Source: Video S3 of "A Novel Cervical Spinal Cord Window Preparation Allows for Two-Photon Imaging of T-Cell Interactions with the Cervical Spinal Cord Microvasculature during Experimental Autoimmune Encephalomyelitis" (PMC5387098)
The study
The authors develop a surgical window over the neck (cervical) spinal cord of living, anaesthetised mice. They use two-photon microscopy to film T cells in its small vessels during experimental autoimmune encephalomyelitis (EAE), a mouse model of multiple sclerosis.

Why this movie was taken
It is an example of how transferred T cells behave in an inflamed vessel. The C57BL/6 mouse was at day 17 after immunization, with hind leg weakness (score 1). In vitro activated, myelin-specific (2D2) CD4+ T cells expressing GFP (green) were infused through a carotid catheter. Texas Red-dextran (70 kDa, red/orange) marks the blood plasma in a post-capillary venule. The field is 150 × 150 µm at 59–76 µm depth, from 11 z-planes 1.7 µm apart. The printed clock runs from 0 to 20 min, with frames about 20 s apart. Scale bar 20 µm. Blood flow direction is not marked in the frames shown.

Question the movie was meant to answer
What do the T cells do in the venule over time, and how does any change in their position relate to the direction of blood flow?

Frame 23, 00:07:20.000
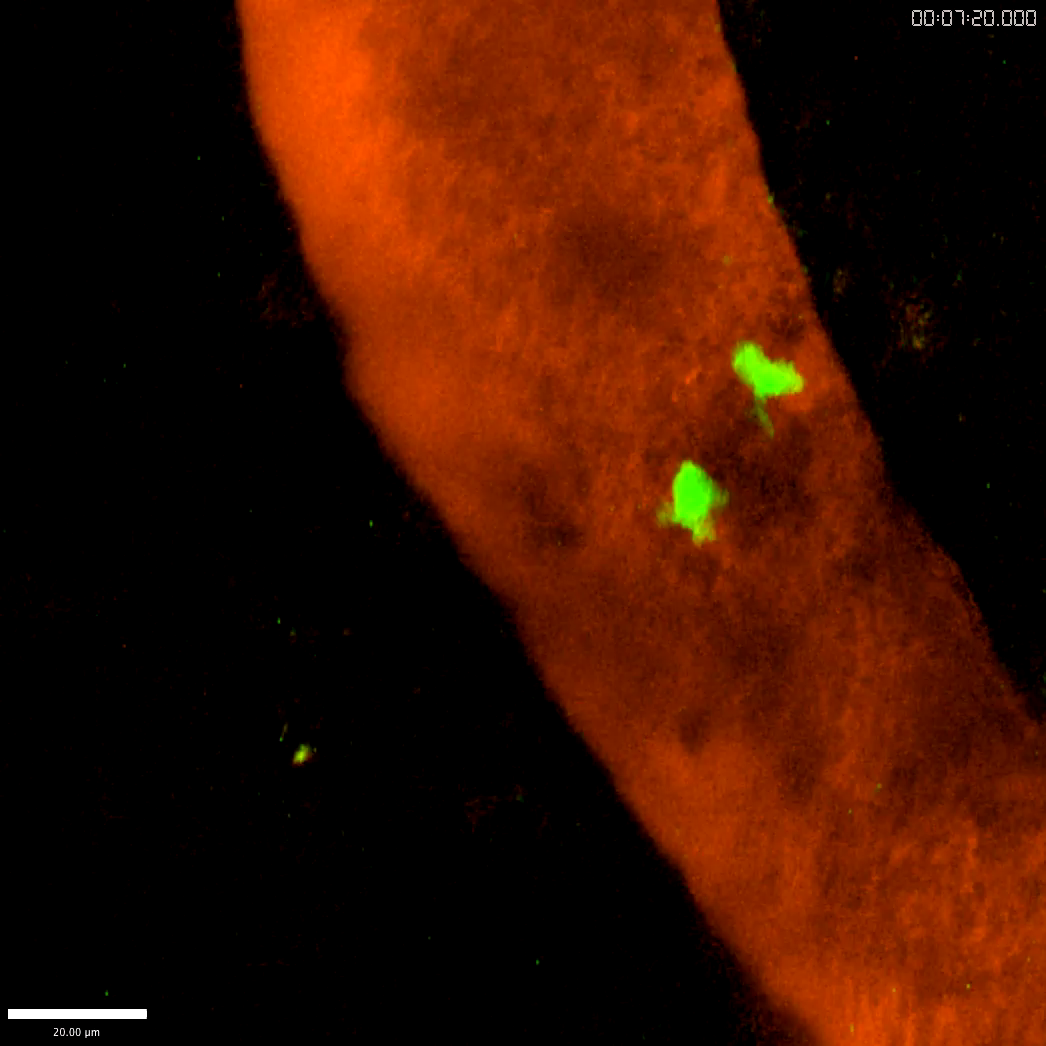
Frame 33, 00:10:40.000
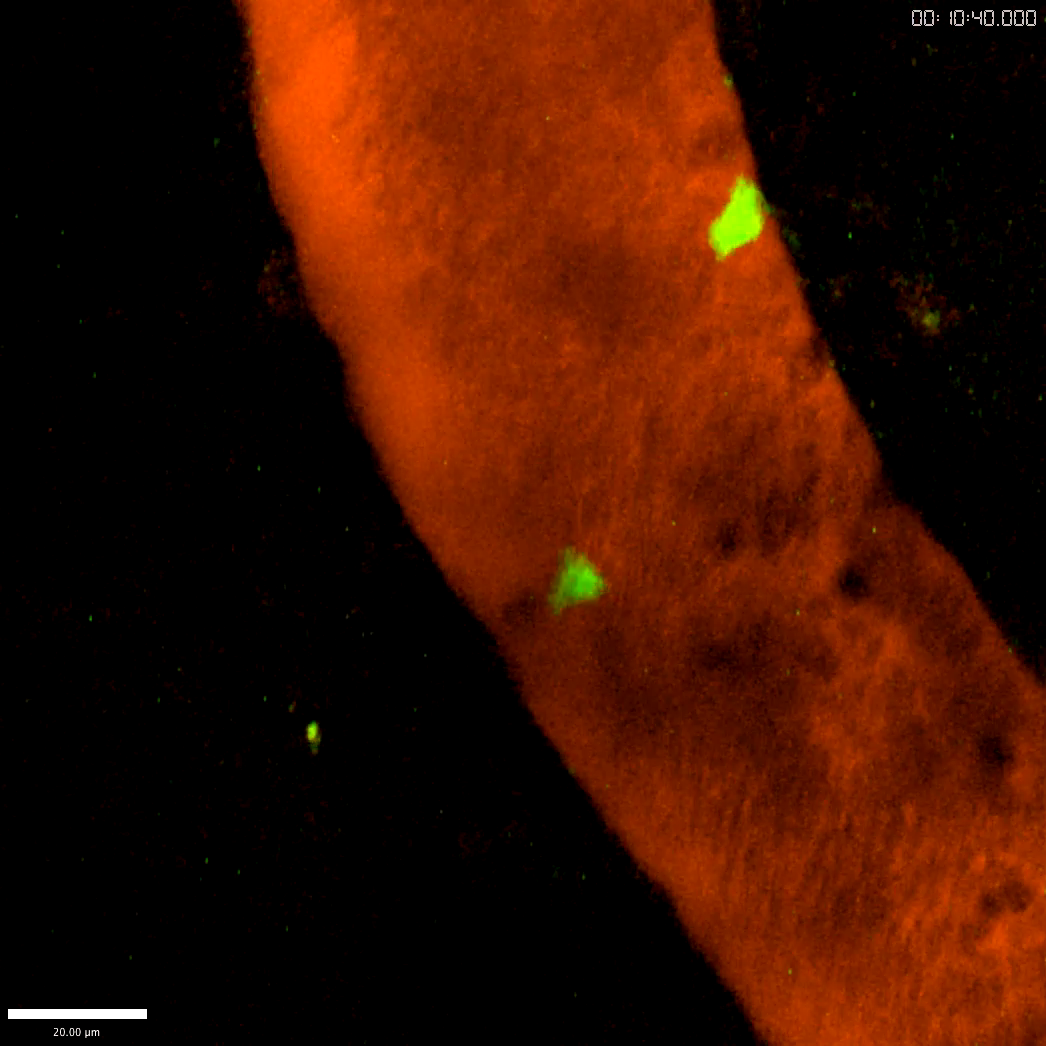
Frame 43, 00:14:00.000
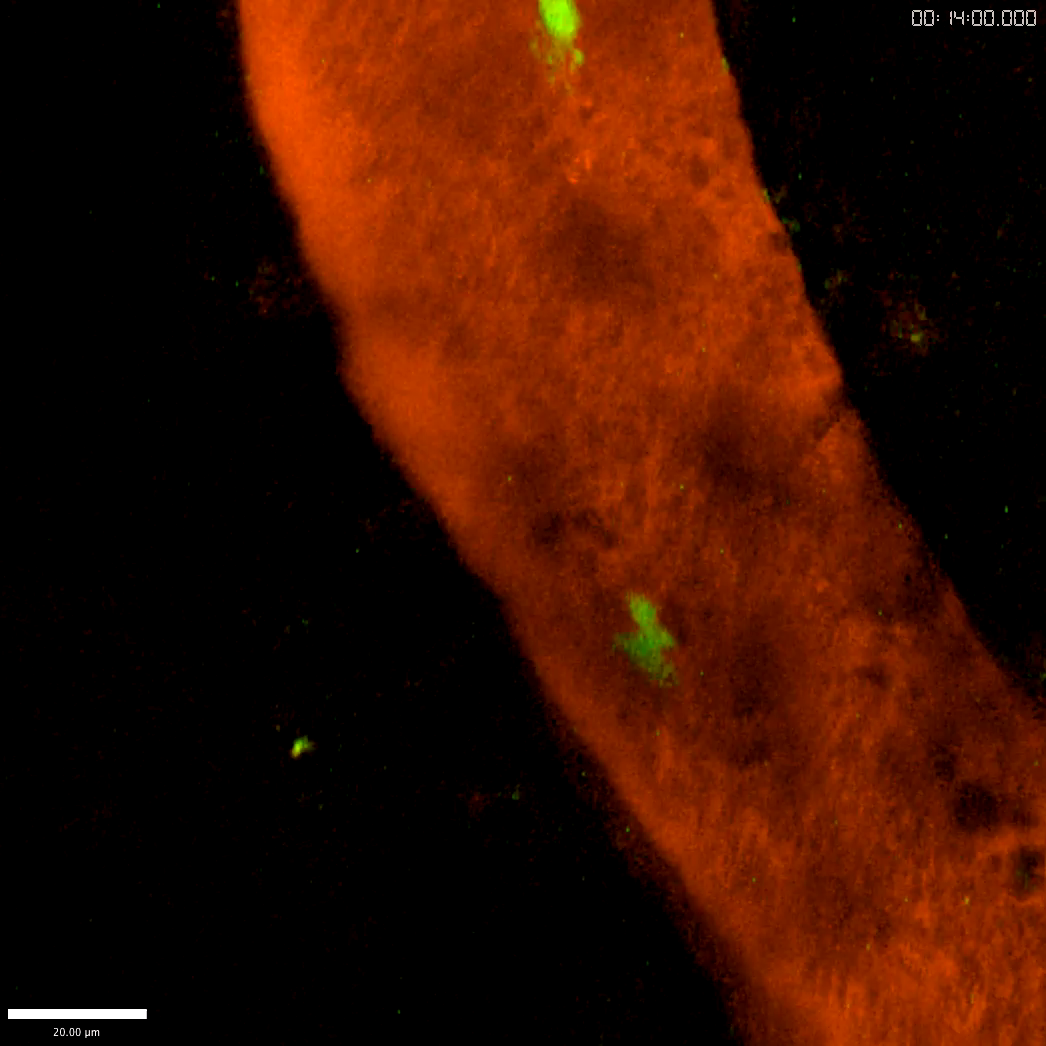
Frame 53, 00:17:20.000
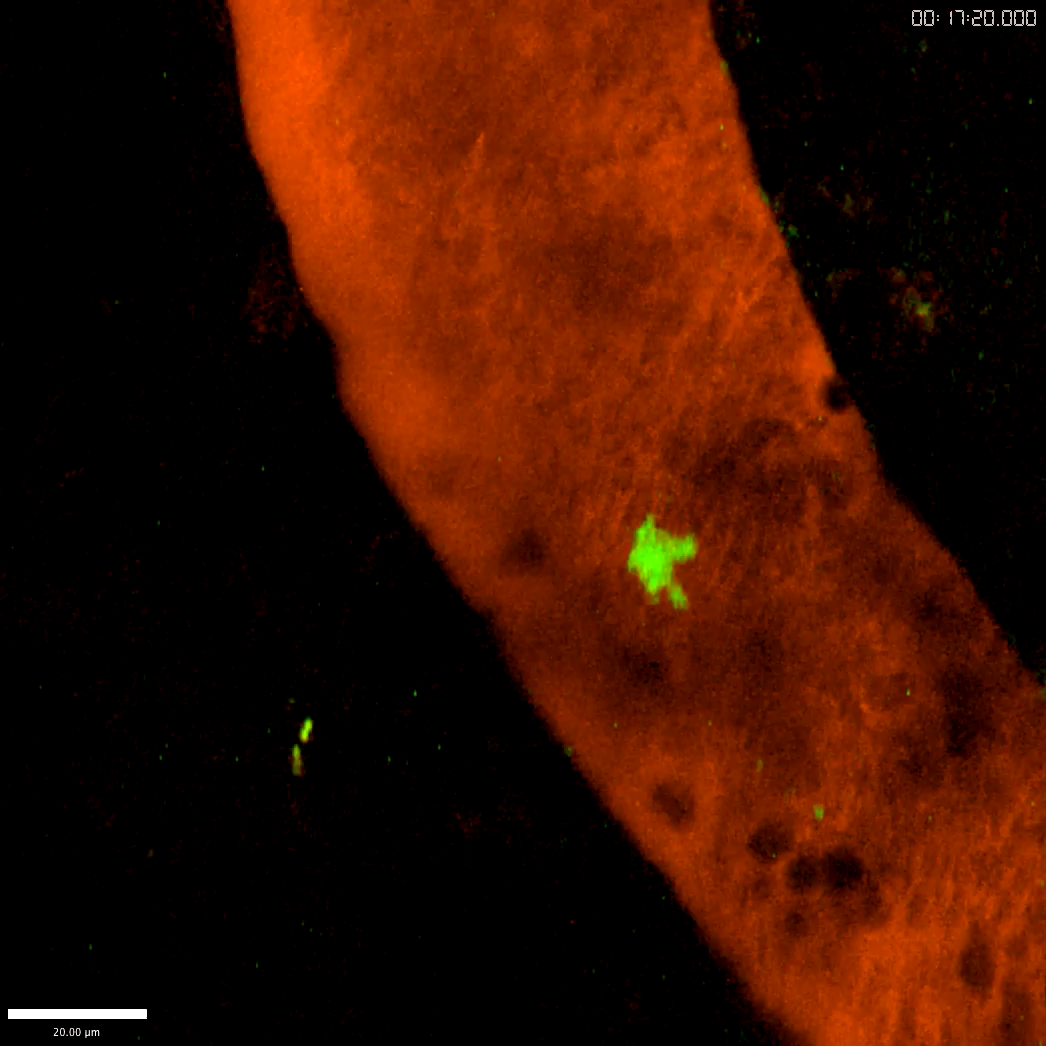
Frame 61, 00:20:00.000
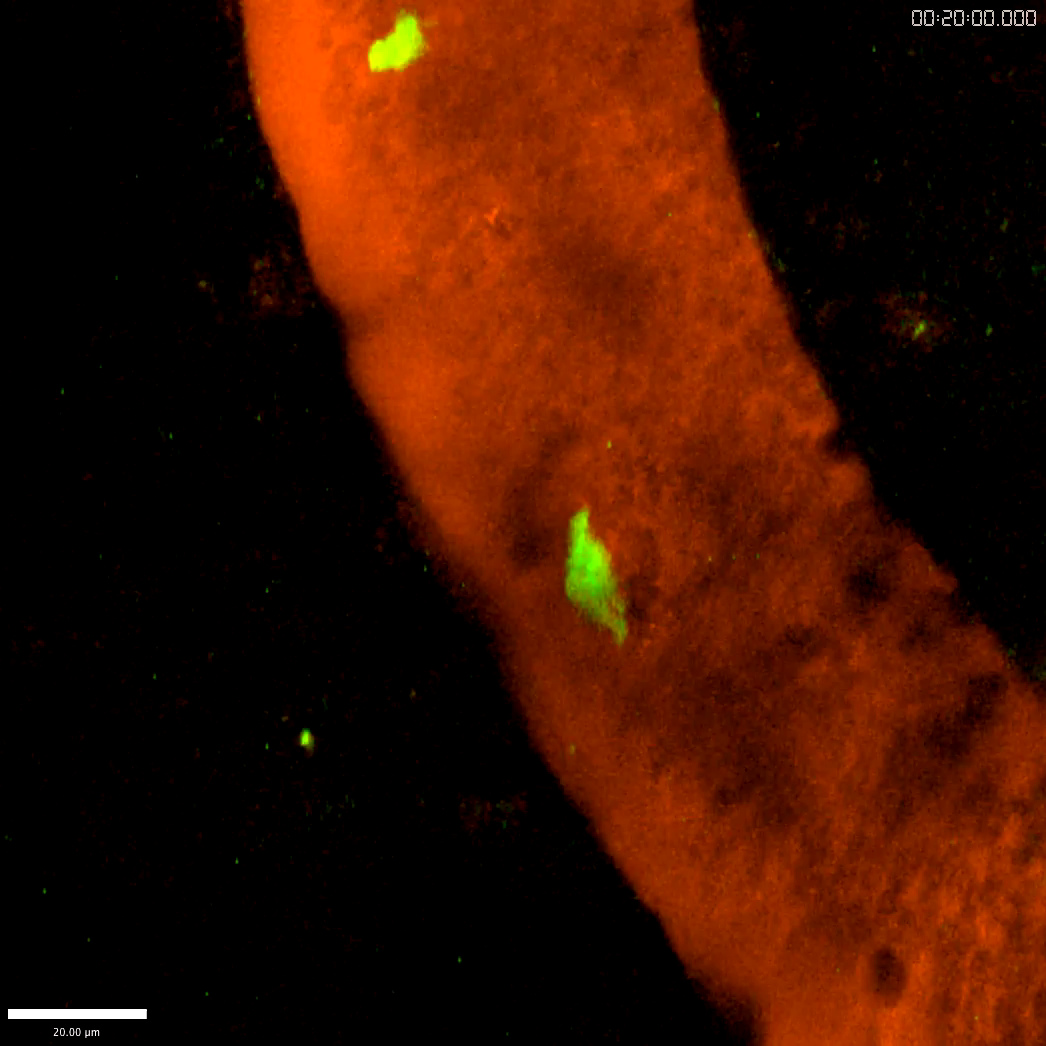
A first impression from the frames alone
Clustered gaps shift together along the venule before dispersing. Seen: between 15:20 and 16:00 a compact group of gaps moves some 7 µm lengthwise away from the T cells while roughly keeping its arrangement, and the extravascular speck does not make this move. By 17:20 the group has spread, with one gap left nearer the margin. Inference: adherent host leukocytes may be linked to each other or to a platelet or fibrin scaffold and dragged or crawling as a group, which differs from independent recruitment and detachment as the notes describe. If shear drives the drift, it offers a weak flow-direction cue, in the same sense as the low-confidence inference from the bright layer.

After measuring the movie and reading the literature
Crowded vessel cells: joint movement not shown
A knot of dark, dye-free spots, probably unlabelled white blood cells, forms in an inflamed spinal cord vein; followed by nearest position, only one of three spots moves about 7 µm, so a joint shift is not shown, although images 20 seconds apart cannot fully rule it out.

First, what could not be settled. The gaps sit about 7 µm apart, the claimed shift is about 7 µm, and images come every 20 s, so each gap's identity is uncertain. Cell type and any platelet or fibrin link are untested, because nothing but the plasma and the transferred T cells is labelled.

The dark spots are places without plasma dye, about the size of a white blood cell. A crowd of them does appear below the bend at 15:00-15:20 and has loosened by 17:20. Duplicated frames do not affect the interval.

Following each gap to its nearest position, 1 of 3 makes the claimed move. Between frames 47 and 49 the lowest gap goes 7.3 µm downstream, the left 1.2 and the middle 2.6; the lowest and left gaps separate from 6.8 to 12.7 µm by frame 50. The inequality holds whichever tissue reference is used. The frame-47 cluster as a rigid pattern matches frames 49 and 50 at 0.50 and 0.49, within the 0.45-0.62 found in gap-free frames, whereas planted shifts are found at 0.71 or better.

Three results point the other way. The step from 48 to 49 looks group-like, the pattern is well kept from 49 to 50 with little movement, and if gaps are allowed to exchange identities a shift of 6.8 then 9.8 µm fits better than the nearest-position reading. That fit is chosen from 60-120 assignments and demands jumps of 7-10 µm in one step, so I give joint movement about 15%.

The speck used by the first reader is a weak control: from 48 to 49 it moved up while an upstream gap and the vessel outline fit moved down. By frame 50, however, the lowest gap's move survives every correction at 6.6-8.5 µm, so tissue motion is unlikely to explain all of it.

Three other followed gaps took different paths: one about 9.5 µm upstream early on, and two that moved upstream and crosswise after the crowd loosened. Such variety fits individual crawling better than drag by flow, which the paper's arrow shows running down the venule.

Figure 6 crops the cluster out of view, and the passages and legend read do not mention gaps. Host monocytes crawling with and against flow in EAE spinal vessels are already published. Five other movies could not test repetition.

Conclusion: a transient crowd of probable host leukocytes, one of which moved downstream. Joint movement is not shown, and not fully excluded. Faster imaging with Ly6G, CX3CR1 and CD41 labels would decide.

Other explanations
1. The whole cluster or part of it moves jointly (contact, linkage or drag), about 15%. For: identity-swapped fits, the 48->49 step, template peak at 6.9 µm in 49, steady left-middle spacing, and lowest-middle steady over 48-50. Against: the swap needs 48->49 jumps of about 50-70 px (7-10 µm in 20 s), whereas the 47->48 arrangement favours unswapped identities (rms 1.95 vs 6.02 µm next best); whole-pattern match at null level. A platelet or fibrin scaffold in particular has no label or direct evidence.
2. Tissue movement or change of optical slice makes most of the shift, about 10%. For: frame 49 has a different vessel outline and references moving oppositely; mask correction cuts the lowest gap's 47->49 shift to 1.4 µm. Against: by frame 50 the lowest gap's shift is 6.6-8.5 µm under every correction.
3. Turnover: different cells occupy the sites in successive frames, about 5%. Not excluded at 20 s sampling.
Flow cue: Figure 6 prints flow down the venule. The lowest gap went with it; another gap went against it. Gap drift is not a reliable flow cue.

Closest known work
Nearest: PMC5332504 (passages opened): CX3CR1-GFP monocytes in EAE spinal cord vessels crawl with and against the flow, about 35% against it at peak disease. Same: host leukocytes on the luminal wall of spinal vessels in EAE, moving both ways. Differs: labelled cells; no joint movement in the passages read.
PMC4038594 (passages opened): describes vascular crawling leukocytes as monocytes and neutrophils, with lymphocytes in EAE. Supports likely identity; differs in that its counts are from fixed brain sections.
PMC8089477 (abstract opening only): neutrophils on lung endothelium aggregate in clusters after E. coli challenge; different organ and stimulus.
PMC5387098 (source): T cells crawl with and against flow in this venule.
Left as new: only a possible brief joint movement, which is not shown.

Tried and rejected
Automatic gap detection gave 53-73 hits per frame, mostly texture. Mask and speck registrations disagree in y, so neither is trusted alone. Left tissue blob failed as a landmark; right one too noisy. The first lone-gap track ran out of the vessel; the re-seeded one is used only for frames 1-9, before a second gap makes it ambiguous. A first reference-gap track drifted into shadow and was redone. Identity-swapping fits favour a joint shift but were not calibrated against chance. The left gap was recovered less precisely in planted tests, with one error of about 11 px.

